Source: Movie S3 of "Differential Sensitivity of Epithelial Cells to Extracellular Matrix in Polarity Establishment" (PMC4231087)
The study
The author compares three epithelial cell lines, MDCK II (dog kidney), EpH4 (mouse mammary gland) and R2/7 α-Cate (human colon), in flat culture, in matrix gels and in suspension, asking how apical-basal polarity and 3-D organisation are set up.

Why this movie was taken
It is one of three matching recordings, one per cell line, of cells in suspension culture. It shows R2/7 α-Cate cells: a subclone of the DLD-1 colon cancer line that lacks α-catenin, made to express wild-type mouse αE-catenin, a cell-cell adhesion protein. Cells were put in a U-bottom well with a non-adherent Lipidure coat and left 1-2 h to settle before imaging. Transmitted light, 10x phase objective, single panel; no fluorescent marker. The U-shaped bottom is not optically ideal. One frame every 30 min for 24 h; the clock counts from the start of imaging (the last frame, 001:00:00, appears to read days:hours:minutes). Scale bar 100 µm.

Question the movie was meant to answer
How do the cells move, contact one another and arrange themselves over 24 h without a surface to attach to, and when?

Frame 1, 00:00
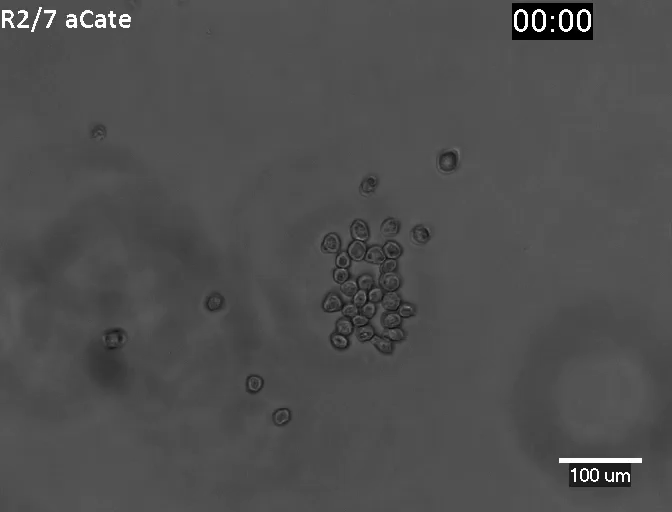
These are colon cancer epithelial cells whose cadherin adhesion has been repaired. E-cadherin on one cell binds E-cadherin on its neighbour, and β-catenin and α-catenin link that complex to cortical actin. The parental R2/7 line lacks α-catenin, so its cadherins are poorly coupled to actin; the added αE-catenin should restore that link, letting cells widen their contacts and transmit actomyosin tension through them. In other epithelial cells, this coupling drives compaction of loose aggregates. The non-adherent coat denies integrins a substrate, so the experiment asks what cells build when essentially all they can hold is each other.

After 1-2 h of settling, the cells are gathered but not yet compacted. About thirty lie in a loose, roughly single-layered raft about 100 by 160 µm, with several more scattered singly around it. Each keeps its own rounded or slightly angular outline, and many touch only over short stretches, which suggests that cortical tension still dominates over adhesion. Cells joined in chains surround an open gap, so neighbours may already be sticking, though sedimentation into the curved well bottom probably brought them together. A still frame cannot separate bonded from merely touching cells, and nothing here yet shows polarity or a lumen.

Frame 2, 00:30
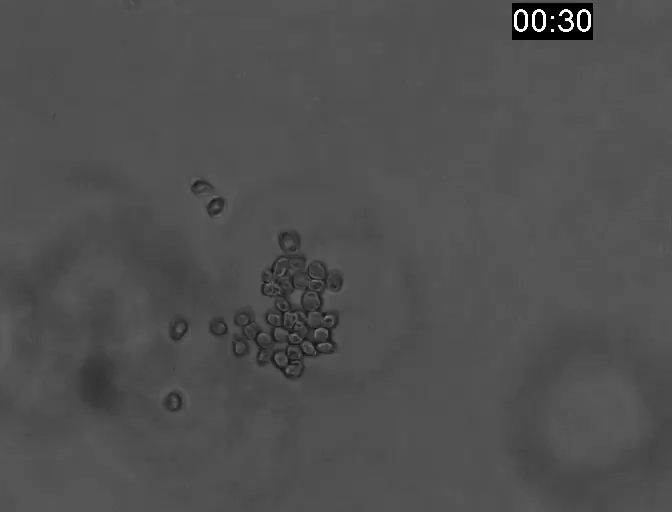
The cells are beginning to flatten against each other in places: cadherin bonds are probably spreading along the membranes that touch, while cortical tension relaxes there, the step that αE-catenin should support by tying cadherin to actin. In the raft's lower half, many rounded cells now meet along straight faces and look squared, although coarse image compression in this frame may sharpen those edges. The open gap among the upper cells is smaller, but I cannot match every cell or be sure it is the same gap. The raft as a whole covers no less area than at 00:00, so it is not yet drawing together.

The raft has also moved roughly 70 µm relative to the well while staying together, and a short chain of cells now hangs from one flank. More than 2 µm/min is fast for active migration with no substrate. The whole view shifted by some 25 µm in another direction over the same half-hour, so the plate was probably disturbed or repositioned, and sliding or fluid motion along the curved bottom is the likelier cause. Holding together through that move supports real bonding, though a gentle flow would test it only weakly. Outlines remain distinct.

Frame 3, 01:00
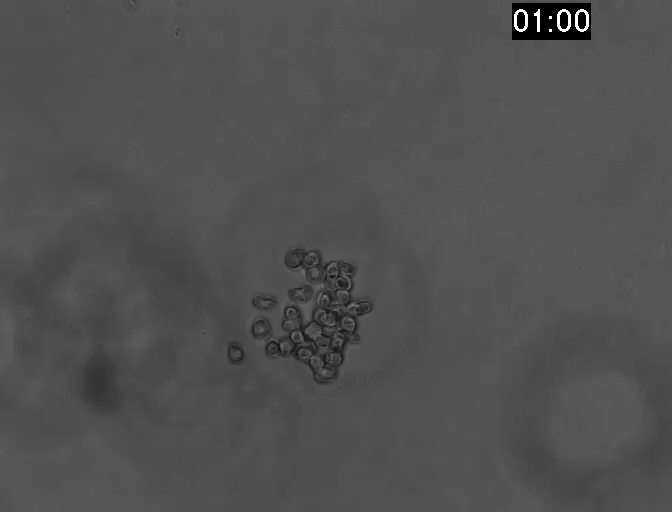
The cells are still reshuffling: contacts seem strong enough to hold a cluster together but weak enough to let neighbours swing around and change partners. The upper part of the raft has loosened into chains around a bay open on one side, so the smaller gap I noted at 00:30 was not lasting compaction. The lower part holds together better. Cells there are tightly packed, some outlines overlap or are hard to separate, and those at the lower tip share a smoother edge. Cadherin-actin coupling may be strengthening there, though cells piling up in the curved well would look similar.

The raft has drifted back by roughly 30 µm, reversing part of its earlier move, with no shift of the view this time. The outlying cells have gathered in. The distant pair and the lowest single cell have left their earlier positions, and the few remaining loose cells lie close to the raft's flank, although I cannot match each one across 30 min. A raft returning as single cells close in fits gravity carrying both down to the lowest point of the curved bottom, with adhesion then retaining those that touch; residual flow could do the same.

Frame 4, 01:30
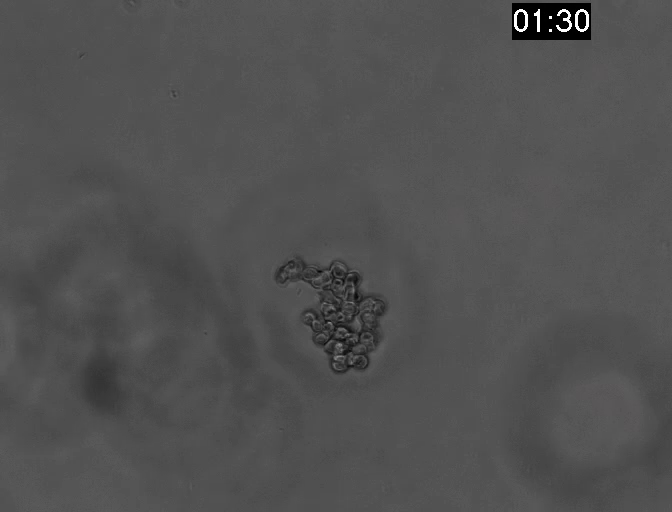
The cells have become one connected aggregate, and they are now drawing together without rounding up. The three loose bodies beside the flank are no longer separate. They have probably joined the cluster, although I cannot match them individually across 30 min. The area the cells cover has fallen by about a fifth to a quarter since 01:00, and more outlines overlap, so gaps between cells are closing or cells are stacking on one another. The cluster has also slid another 25 µm or so in the same direction as before, as expected if it is still settling toward the lowest point of the well.

The shape is still far from a sphere. A chain of cells projects from the upper end, and its outermost cells have partly blurred outlines, as if their contacts are widening. A small gap separates the body from cells along the opposite flank; it looks like space left between chains, and nothing suggests a polarised lumen. The smoother lower tip I noted at 01:00 did not last, since two distinct rounded cells now sit there. Cadherin contacts thus probably hold the cells together before they remodel enough to smooth the aggregate's surface.

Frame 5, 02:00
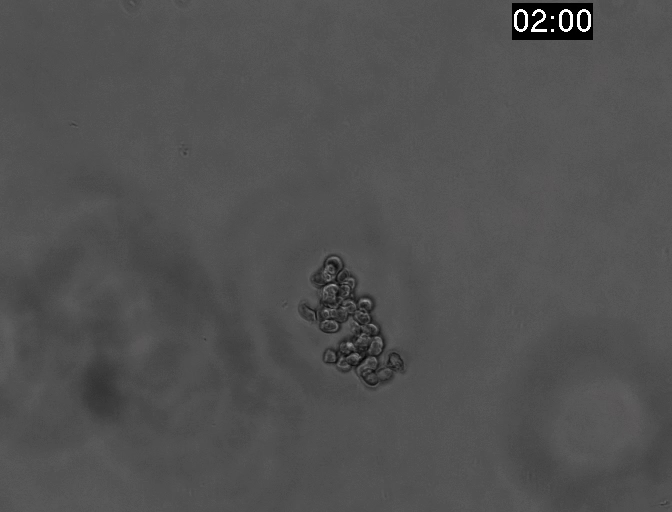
The cells are still rearranging through flexible contacts: adhesion holds most of them together, but their groups have not yet joined into one mass. The chain that projected from the upper end is gone, probably folded into the small clump now there. The middle has opened instead: an upper and a lower group are joined by a narrow bridge of cells beside a bay open on one side, and a short chain trails from the lower end. The aggregate is therefore longer again, and the gap beside the body has not persisted as an enclosed space. The area covered has not grown back, however, so the closeness gained by 01:30 is kept within the groups while the groups swing apart.

Locally, some contacts look broader. Several cells in both groups share smooth outer edges, and one at the top curves around smaller bodies, through either spreading contact or overlap in depth. One elongated cell lies at the flank with little or no visible contact, so bonding may still be reversible. Passive swinging or drift in the well could explain much of this change; the cadherin-actin link is probably strengthening contact by contact.

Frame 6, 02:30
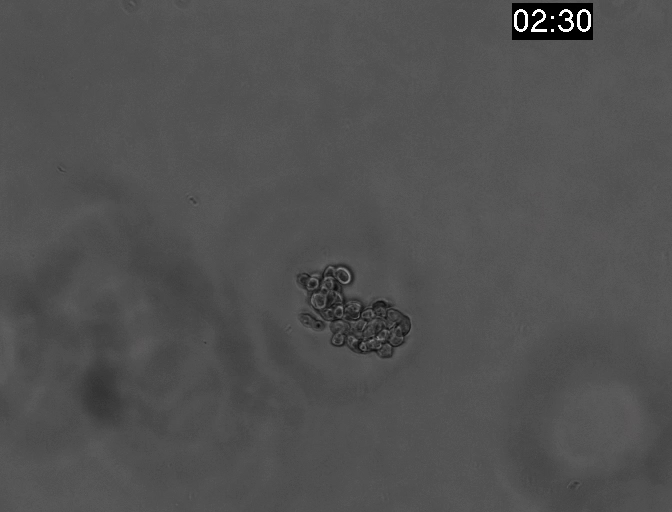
The lower group is now drawing into a dense mass, while the upper group stays loose, so the cells are consolidating unevenly. The chain that trailed from the lower end is gone, probably folded in. The lower group has swung up against the upper one, closing the bay and turning the aggregate into an L joined by broader contact. In the lower arm, cells meet with few gaps, and those at its far end share a smooth, curved outer edge. That fits cadherin contacts widening, though stacking in the curved well could add to the effect. What drives the widening is not visible. In a later study of α-catenin-rescued R2/7 cells, blocking myosin II did not stop spheroids forming, whereas blocking actin remodelling did [PMC10511042], so actin and junction remodelling is a better guess than strong contraction.

The upper arm still ends in two small branches of rounded cells, where contacts remain narrow. The elongated body at the flank is still separate and now looks two-lobed, perhaps a doublet or an unhealthy cell; proximity alone has not brought it in. Because earlier compaction reversed, this mass needs to persist before it counts as stable.

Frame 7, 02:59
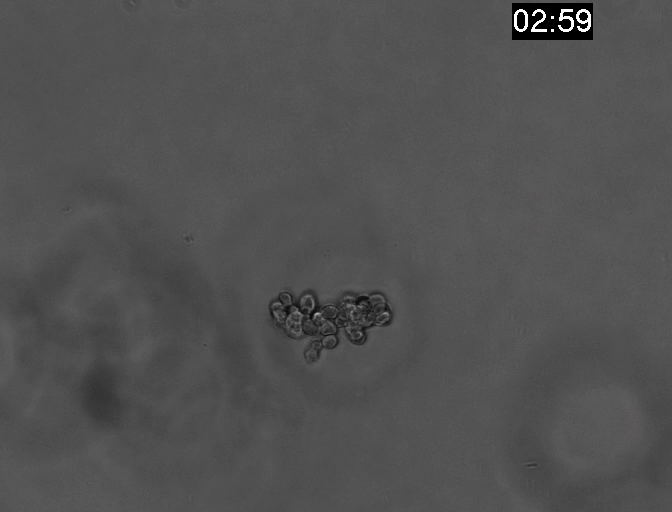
The cells still behave as linked groups on a flexible joint: their bonds hold the aggregate together but do not fix its shape. The L has opened into a nearly straight bar about as long as before, so its outline has not rounded up. The dense group probably survives at one end, now smaller in outline with cells harder to tell apart. That fits tighter packing, but cells may also have stacked in depth or shifted into the looser middle, where rounded cells meet over narrow contacts.

At the opposite end, several cells share a smoother outer edge while two still bulge out, so contacts there may be widening locally. The separate two-lobed body is no longer alone. A short chain now hangs from the middle, and its blurred end may be that body, captured late, though I cannot trace it. Drift or settling could swing the arms; cadherin-actin coupling probably keeps them joined, without yet rounding the whole.

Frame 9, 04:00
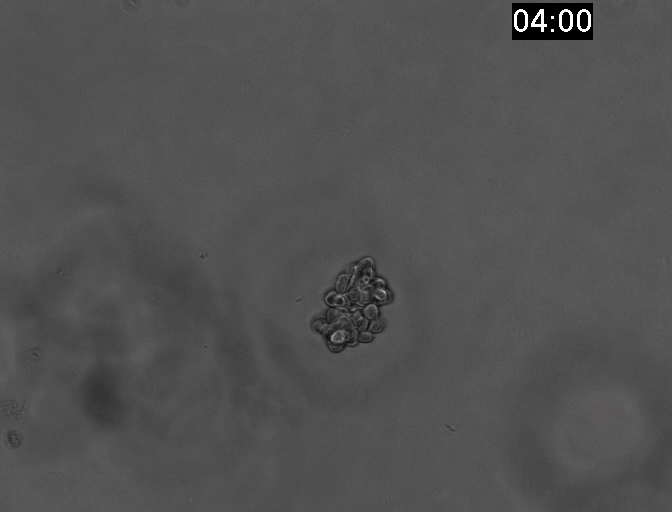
The two linked groups of cells have closed up against each other, so the aggregate is becoming stockier. At first they still formed a narrow-waisted bar that was turning as a whole. By 04:00 it had turned further and shortened by roughly a fifth, most of it in the second half-hour, while its width hardly changed. The cells have therefore drawn together or stacked in depth rather than spreading sideways. The side chain has gone, probably folded into the body, and no cell clearly stands apart nearby. In the same cell line carrying wild-type α-catenin, groups of cells swing like arms about a shared point and fuse where they touch [PMC10511042], and the closing seen here fits that. Rolling, tilting or settling in the curved well could also shorten the outline.

The former waist is now a broad zone of contact, still marked by a notch on one flank, so the groups have met without merging smoothly. Elongated cells lie closely side by side at the upper end, which fits widening lateral contacts, yet rounded cells still bulge all around the edge. Surface smoothing therefore lags behind gathering, and because earlier shortening reversed, this shape still has to persist. No lumen is evident.

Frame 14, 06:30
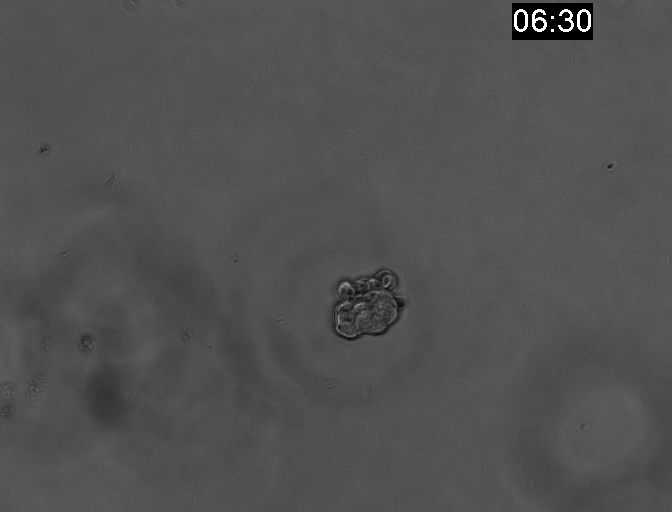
Two cell groups are now fusing into one smooth-edged body. A clear waist was present again at 04:30, although borders inside the lower group were already fading. By 05:00 the groups lay side by side as two lobes. At 05:30 much of their outer edge was smooth and individual outlines hard to see, and over the next hour the cleft between them grew shallower. The aggregate is about a sixth shorter than at 04:00, but nearly all of that came by 05:00, and the area it covers falls only slightly afterward. What is new is therefore the broadening of contact between lobes and the smoothing of their surface, which rolling would not easily explain over several frames. Membranes pressed flat together lose phase contrast, so faded borders fit broad contacts. αE-catenin-containing junctions probably remodel here, as old contacts at the facing surfaces give way to new ones. In the same line, fusion of spheroids takes a few hours and depends on α-catenin releasing vinculin at low tension [PMC10511042].

Several rounded cells remain as a row along one side, attached but not integrated. They may have weaker adhesion, including less αE-catenin, or be unhealthy; without a marker these cannot be separated. Cells thus gathered hours before the lobes fused, and no lumen is evident.

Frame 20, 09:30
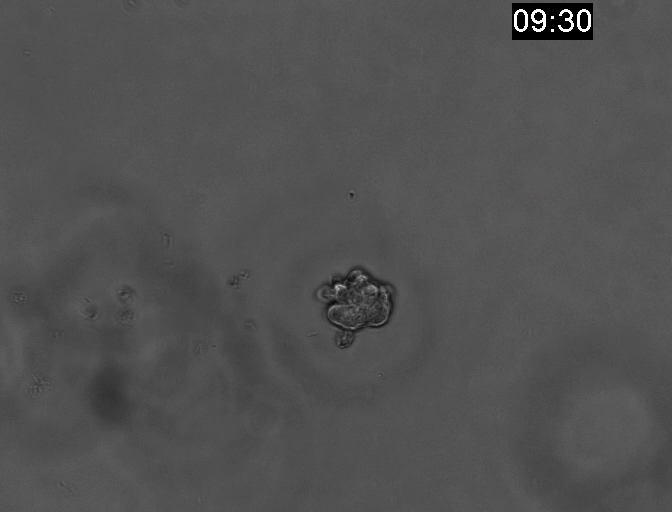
The fused core is now holding, the persistence that earlier closures lacked: its cells stay packed with mostly indistinct borders for three more hours while the aggregate turns and shifts in the well. Its smooth lower margin, clearest at 08:30-09:00, fits neighbouring cells joined edge to edge by cadherin-αE-catenin junctions and sharing a continuous actin cortex. The area the aggregate covers stays nearly level, however, so the earlier shrinkage has given way to slow local remodelling.

The row of rounded cells no longer sits apart along one side. By 08:00 cells crowd closely over the core, probably through widening contacts, though rotation could superimpose them. Integration remains incomplete: at 09:30 several still bulge from the upper side, rounded lobes and a notch show again, and one cell hangs from the lower edge by a narrow contact. A similar cell has been there since 08:00, so touching the core does not ensure incorporation. Weak adhesion or poor health could explain this. No lumen is evident.

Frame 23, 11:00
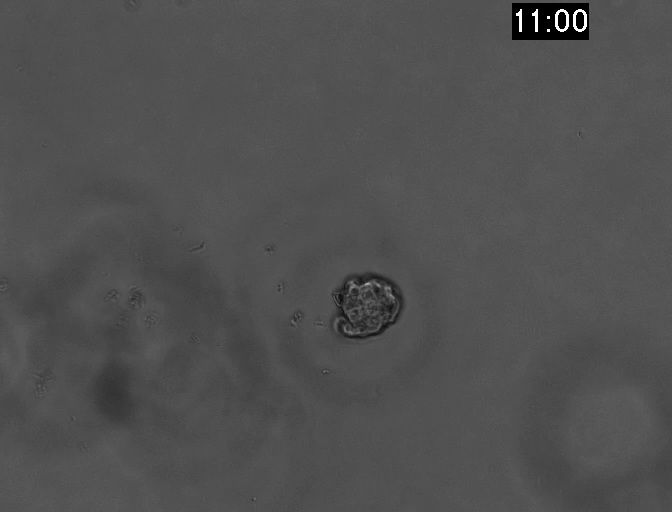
The cells are now drawing their outlying members against the core, and the aggregate is rounding up as one body. At 10:00 it was still angular, with two rounded cells protruding from one corner and the formerly hanging cell pressed broadly against the lower tip. By 10:30 bulging cells lay along one flank and the lower tip still projected. At 11:00 most of the perimeter is a continuous curve, broken by a notch on one flank with a small dark body above it and a curled lip below. Cells probably turn narrow attachments into broad ones by remodelling their cadherin-αE-catenin junctions and cortical actin.

The hanging cell may have become part of that lip, so its slow incorporation need not mean weak adhesion, but turning could also hide it. Rounded outlines remain visible inside, and the core is hardly smaller, so this is mainly surface remodelling. The rounder shape rests on one frame and must persist. No lumen is evident.

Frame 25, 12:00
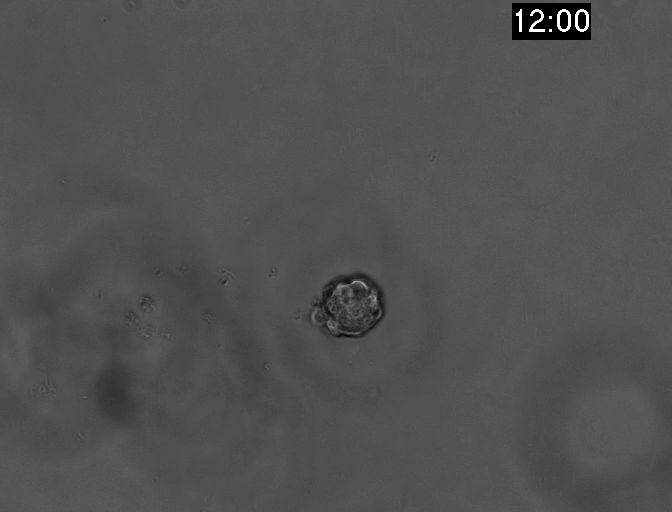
The core now has a near-circular outline, roughly 65 µm across, and the rounding that rested on one frame at 11:00 has held; its depth is unseen, so it may be a thick disc rather than a sphere. The flank that carried the notch stayed uneven longest: at 11:30 several rounded cells bulged there, with a small bright, refractile body below them. By 12:00 most of that flank has joined the curve, leaving two small rounded bodies attached at its side. The cells are probably maximising their contact with neighbours through cadherin-αE-catenin junctions that remain plastic, which draws bulging cells in, although turning could hide some of them.

The lower margin is a smooth arc while the upper one is gently scalloped, so individual surface cells still bow outward. Borders inside are harder to follow, as expected if cells are tightly packed or the body has thickened in depth. The attached bodies may be late-joining cells, or weakly adhesive or dying cells being excluded; the refractile one could also have been a rounded dividing cell. No lumen is evident.

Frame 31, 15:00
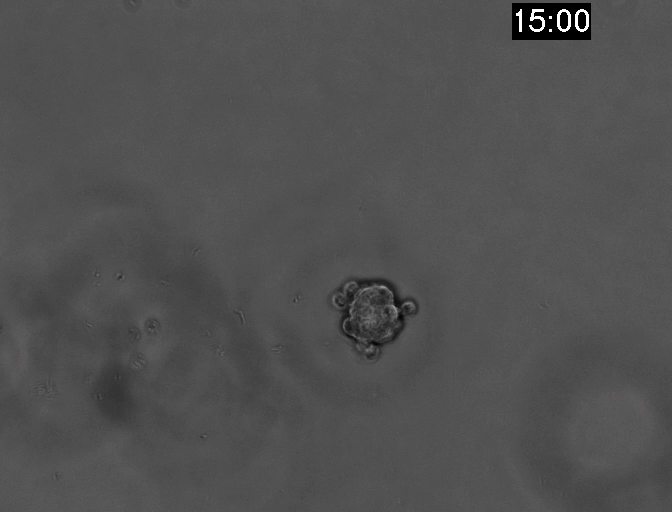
The core is staying compact while rounded bodies stand out at more sites around its surface, so the cells are probably sorting into a cohesive majority and a poorly integrated minority. At 12:30 one body clearly stood out from the flank. By 13:30-14:00 others sat at separate sites around the perimeter, and at 15:00 about five protrude, one by a narrow contact. Several measure 17-20 µm across, close to the single cells of the first frame, so they are probably whole cells rather than fragments. Meanwhile the core's borders stay hard to trace, which fits broad cadherin-αE-catenin contacts. Weakly adhesive cells, perhaps low in αE-catenin, would be displaced outward as the others maximise their mutual contacts. Dying cells being extruded is an equally good explanation without a viability marker.

Some bodies may only have turned into view, so the near-circular outline I described at 12:00 partly hid cells above or below it. Round, ring-like outlines over the core at 12:30 and 13:00 are cell-sized, and they shifted and did not persist as a cavity. They are more likely surface cells or bodies seen face-on than a lumen. By 15:00 the core's edge is also lumpier, so surface smoothing is incomplete.

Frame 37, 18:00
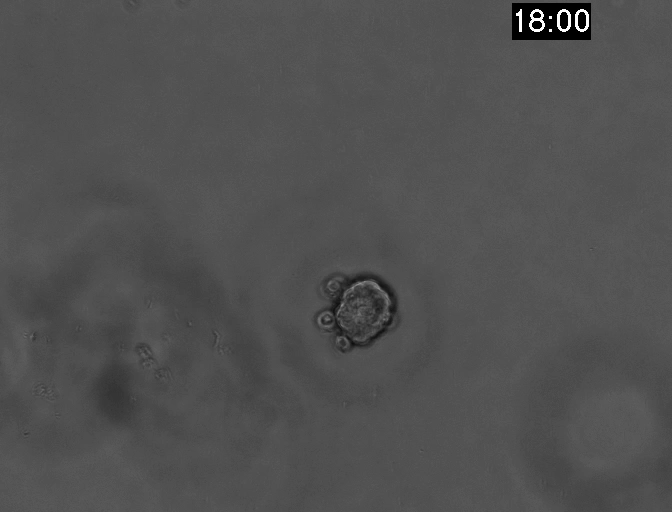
The core and its loosely held cells are now separating more clearly: the core has evened out into a smooth, slightly oval body, while the rounded bodies remain outside on narrow contacts. The lumpy edge I noted at 15:00 was temporary. From 15:30 the core's margin is more even, and by 17:00-18:00 it is nearly continuous, with only shallow scallops. Its size barely changes over these three hours, about 65 µm across, so the cells are not packing further. They are probably adjusting cadherin-αE-catenin contacts and cortical actin at the surface.

By 18:00 three rounded bodies sit along one flank. The one on the opposite flank stood out until 16:30, lay closer at 17:00, and is only a low bump afterward; it may have flattened in, or turned out of view. Bodies that stay attached for hours without spreading fit weak adhesion or dying, extruded cells, and the ring-like look of one cannot decide between them. The core's interior is finely textured, with no visible lumen, and its bright rim is partly a phase effect, so it says nothing about polarity.

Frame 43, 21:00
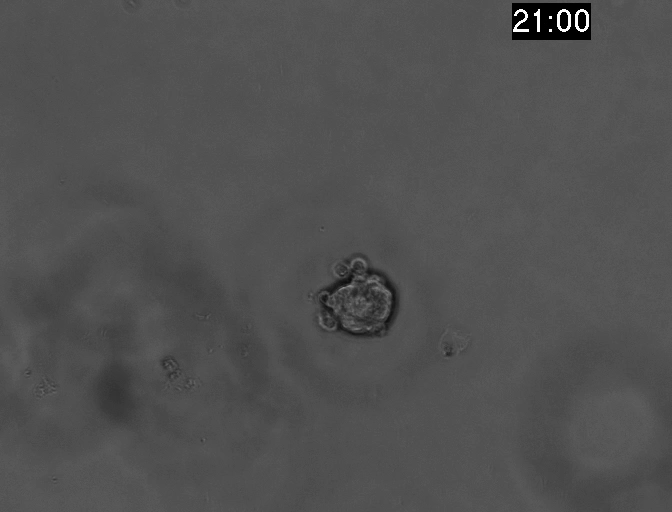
The core is holding as a compact body while its surface and the rounded bodies attached to it keep rearranging. At 18:30 a whole rounded body again stands out on the flank opposite the three others, where only a low bump showed at 18:00; it is lower against the edge from 19:00. The bump was therefore probably a body turned partly out of view, and flattening into the core is the weaker reading. The smooth margin at 18:00 did not last: the core is angular by 19:30 and unevenly scalloped at 21:00. Surface cells are probably still shifting, though turning also changes the outline.

The attached bodies are mostly neither absorbed nor lost. By 20:00 they sit as two small groups on one side, and the core's edge comes to a point beside each. These contacts may therefore bear load through cadherin-αE-catenin, weakening my idea that the bodies are simply non-adhesive; core cells bulging outward would look similar. A thin, ghost-like body with a dark spot, probably a dead-cell remnant, drifts closer from 19:30 without touching. No lumen is evident.

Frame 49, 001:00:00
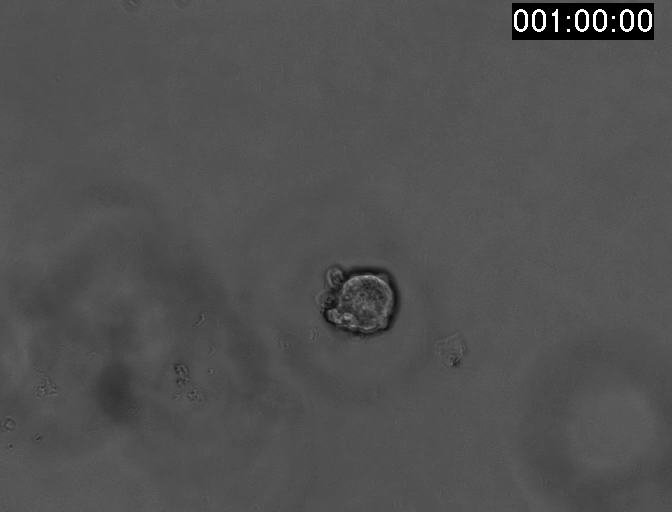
The core's surface has evened out again into a smooth, nearly round body, so its cells are still remodelling a surface that is already compact. Individual surface cells bow outward most at 22:30, giving a scalloped margin; from 23:00 this evens out, and by 23:30-24:00 most of the edge is a continuous curve. Junction and actin remodelling probably restores the shape, although turning contributes. The core changes little in size over these three hours, but at 65-69 µm across it is somewhat wider than the roughly 60 µm of 12:30-14:30. Cell division, flattening or incorporated cells could each account for that.

The rounded bodies stay on one side, some overlapping the core, and are not clearly incorporated. The core's points beside them are gone, so my 21:00 evidence for load-bearing contacts was weak. Tiny particles lie near that flank, but similar ones have drifted past since about 11:00, so they do not mark new cell death. The ghost-like body remains unattached.

Over 24 h, the cells gathered within about two hours, drew closer until about 05:00, fused as two lobes by 06:30, then slowly rounded. No lumen is evident, and unlabelled images cannot establish whether the outer cells are polarised.

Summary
These cells build a multicellular body using mainly adhesion to each other. At 00:00 about thirty lie in a loose raft with single cells around it. By 01:30-02:00 most form one connected but irregular aggregate; settling in the curved well probably brought them together and cell bonds retained them. The aggregate then keeps folding, opening and reclosing, yet the area it covers falls by about half between 01:00 and 05:00. Between 05:00 and 06:30 two lobes fuse and borders fade with little further shrinkage. The fused core persists to 09:30, becomes near-circular at 11:00-12:00, and then remodels its surface until 24 h, widening slightly from about 60 to 65-69 µm. Whole-cell-sized bodies remain attached outside. No molecule was seen and there is no α-catenin-negative control here. In other work, parental R2/7 cells did not adhere in suspension and wild-type α-catenin restored rounding; actin remodelling was needed, but myosin II activity was not [PMC10511042]. Remodelling of cadherin-αE-catenin junctions is therefore a likelier mechanism than strong contraction.

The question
The movie answers this partly. The sequence of arrangement is clear: scattered cells and raft (00:00), connected aggregate (01:30-02:00), progressive drawing together (to 05:00), lobe fusion (05:00-06:30) and a near-circular core (12:00) that is still present at 001:00:00. How the cells move is less clear. Half-hour intervals prevent tracking individuals, and drift, rolling and settling cannot be separated from active movement. The matching movies show that this is not the only outcome: MDCK II cells also gather early but end as several touching spheroids that do not fuse, while EpH4 cells gather more slowly into one mass. Inside the core, the arrangement is unresolved: no lumen is evident, but a small one could be missed, and polarity cannot be judged without markers. Rescued R2/7 spheroids elsewhere carried tight junctions over their outer, apical surface [PMC10511042], so an apical-out surface is plausible. This is one aggregate per line.

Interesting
First, fusion and rounding lag gathering by about three hours. DLD-1 aggregates elsewhere also kept their shape for 4-5 h before rounding, and groups of rescued R2/7 cells swung and fused much as here [PMC10511042]. The lag is fairly certain; its cause is a guess, perhaps restoring surface E-cadherin or making junctions that can remodel. Compare cadherin-sparing with ordinary dissociation, and image E-cadherin turnover during fusion.

Second, bodies about the size of single cells stay attached outside the core from 12:00 to 24 h, though identities cannot be followed throughout. One that seemed to flatten in by 18:00 stood out again at 18:30. They could be cells with low αE-catenin or dying, extruded cells. Use a viability dye, a caspase reporter and tagged αE-catenin; mixing high- and low-expressing cells would test sorting.

Third, the core's outline enlarges by roughly a fifth to a quarter in area from 12:00-14:30 to 20:00-24:00. Division, flattening or incorporated cells could cause this. Confidence is moderate, because depth is unseen and turning changes the outline. Light-sheet nuclear counts and EdU labelling would separate these.

